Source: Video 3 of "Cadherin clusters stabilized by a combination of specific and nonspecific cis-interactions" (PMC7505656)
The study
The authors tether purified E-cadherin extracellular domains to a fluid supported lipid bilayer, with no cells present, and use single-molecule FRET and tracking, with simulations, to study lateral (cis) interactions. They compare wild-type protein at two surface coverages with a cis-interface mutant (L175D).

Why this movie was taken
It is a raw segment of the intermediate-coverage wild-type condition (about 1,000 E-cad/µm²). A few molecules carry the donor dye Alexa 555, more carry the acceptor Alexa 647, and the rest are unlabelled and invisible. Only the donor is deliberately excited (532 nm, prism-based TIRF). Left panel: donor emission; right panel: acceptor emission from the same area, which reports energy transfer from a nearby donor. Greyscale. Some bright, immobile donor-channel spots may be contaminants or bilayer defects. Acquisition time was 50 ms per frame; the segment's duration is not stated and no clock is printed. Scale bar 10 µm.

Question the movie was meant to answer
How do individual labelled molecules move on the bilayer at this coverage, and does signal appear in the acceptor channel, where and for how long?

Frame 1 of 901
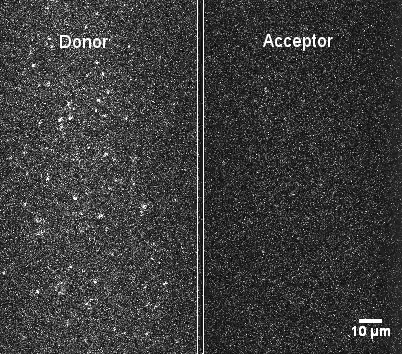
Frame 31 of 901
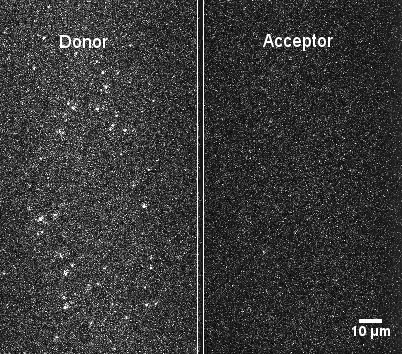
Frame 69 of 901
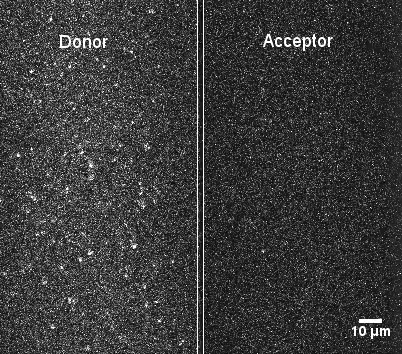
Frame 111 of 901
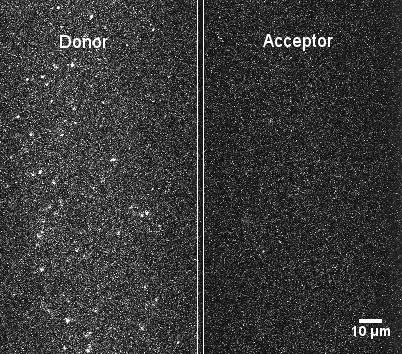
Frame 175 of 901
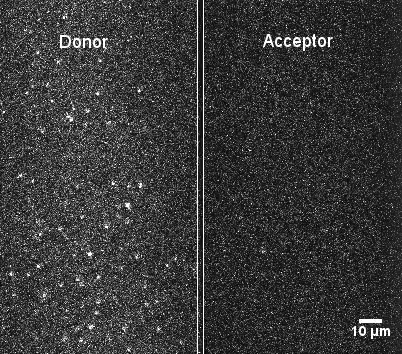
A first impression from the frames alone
Seconds-long acceptor signal appears only with slow or fixed donors. At five sites acceptor signal comes and goes with a slow donor, at about 50-140% of the donor signal against average leakage near 9%, for about 3-9 s. If this is transfer, some E-cadherin domains stay within nanometres of a partner for seconds on a single membrane, much longer than expected for one weak cis contact. That would suggest a multivalent assembly or a trap holding several proteins. The main alternative is a two-colour contaminant, because the two signals change together and never oppositely.

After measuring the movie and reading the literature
Seconds-long two-colour spots, already reported, also in controls
Some spots on the bilayer glow in both donor and acceptor colours for 2-6 seconds, but such episodes are common, occur equally often in the one clip of the mutant lacking the lateral binding interface, and the paper already shows slow, seconds-long pairs of this kind.

The first reader saw donor spots that stay put and shine for seconds in the acceptor channel. All 5 of 5 sites do show acceptor signal, at 26-120% of the donor against leakage near 9%; one, at 26%, is close to the leakage limit. The file repeats frames: 901 frames are about 600 camera frames, so the episodes last about 2-6 s, not 3-9. Clipped donor pixels inflate the ratios somewhat.

Untested first: nothing here proves energy transfer. The donor does not rise as the acceptor goes, on average, no single-dye clip exists, and events were chosen for joint brightness. A two-colour particle would look much the same.

'Only five, only slow' fails. The detector finds 75 two-colour events of at least 1 s and 133 with little donor, against one event in the negated image. High acceptor ratio is no commoner in slow donor tracks (5 of 541) than fast ones (2 of 185). Thirteen acceptor tracks step fast against at most one in shuffled data, though their spread is small; clear travel is seen in the mutant clip. One measurement speaks against seconds-long signal: 0 of 65 long donor tracks exceeds a ratio of 0.3, partly because that tracker removes persistent signal.

The controls bear on mechanism. Two-colour events of at least 2 s number 34 here, 35 in L175D, 15 in high-coverage wild type and 7 at low coverage, or 3.1, 3.3, 1.4 and 1.5 per 1000 µm2. In these single clips they do not need the cis interface. They are twice as dense here as at low coverage, and three times at >=3 s, so some dependence on crowding remains possible. I favour trapped or aggregated protein holding donor and acceptor together (about 50%, inference), then a two-colour contaminant (25%), co-trapped dyes without transfer (15%), and specific cis clusters (10%).

The source paper, the only one opened, already has the core. Figure 1 shows a donor that slows as the acceptor lights and stays nearly 3 s with both dyes bright, and a confined high-FRET molecule lasting 6.6 s. Dwell times have a small tail past 1-2 s at this coverage, with one movie flat near 1% to 3 s. The text invokes trapping and avidity, and the Methods an immobile defect population. What is left is a count: the paper calls colocalization rare, and the raw clips hold dozens of partial-ratio events. That is a methods caveat, to be checked on the authors' filtered tracks and by alternating 532/640 nm excitation.

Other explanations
1. Two-colour contaminant, about 25%. For: no anticorrelation at any of five sites; fast donor-acceptor correlation is positive at two (0.45±0.18, 0.32±0.10) and indistinguishable from zero at three (0.10-0.12, error 0.11-0.13). Present in every two-channel clip. Against: authors saw contaminants only in the donor channel of bilayers without labelled E-cad; ratios vary between sites; densities vary twofold between clips.

2. Co-trapped donor with directly excited acceptors, no transfer, about 15%. For: acceptors outnumber donors about 300:1 in WT; acceptor-only and clip-long acceptor spots are common. Against: acceptor switches with the donor; the authors called direct excitation insignificant.

3. Specific multivalent cis clusters, about 10%. For: density at >=2 s is twice that of low coverage (34 vs 7 events, areas 11,043 and 4,768 µm2); avidity and trapping are in the paper. Against: equal in L175D (35), fewer in high-coverage WT (15).

4. Camera pattern or noise, rejected for transient events: negated image gives 1 against 311. Spot lists share no clear fixed pattern between movies (best 5-7 matches against background 4-5), a weak test. Some sharp permanent acceptor spots may still be camera pattern.

5. Donor leakage, rejected for four of five sites: tracks >=60 file frames reach A/D 0.23 at most. The 0.26 site is close to that limit.

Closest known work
PMC7505656 (the source) is the only paper opened, and the nearest: same slow, confined, seconds-long high-FRET trajectories and trapping/avidity explanation. What is left: counts of partial-ratio two-colour events in the raw clips, which the paper calls rare. Search abstracts only, not opened: PMC10024700 (cadherin-23 lateral clustering by weak multivalent contacts without a specific cis dimer; different cadherin), PMC3847041 (N-cadherin cis/trans FRET in cells), PMC9299298 (simulation of weak cis binding with actin). Thompson et al. 2019, cited in the source for slow diffusion, was not found in the search and not read.

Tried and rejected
Acceptor loss with donor recovery: averages show none, but two-colour events were chosen for joint brightness, acceptor-only ones for a dim donor, and single events were not classified. In acceptor-only events donor goes 3.6 to 2.1 at the end. Camera-fixed pattern: no clear match; first version gave NaNs and was discarded (26). Tracker counts disagree with the rolling detector: 5/541 slow and 2/185 fast tracks with A/D>0.35, 0 of 65 long ones above 0.3 (28). High-coverage WT moving acceptor tracks are below the shuffled null (3 vs 5-13), low coverage has none (36). Negated-image events: 1, 4, 20, 1 for main, high WT, L175D, low coverage (35), so the mutant detector is noisiest. Event position scatter was not trusted as motion.

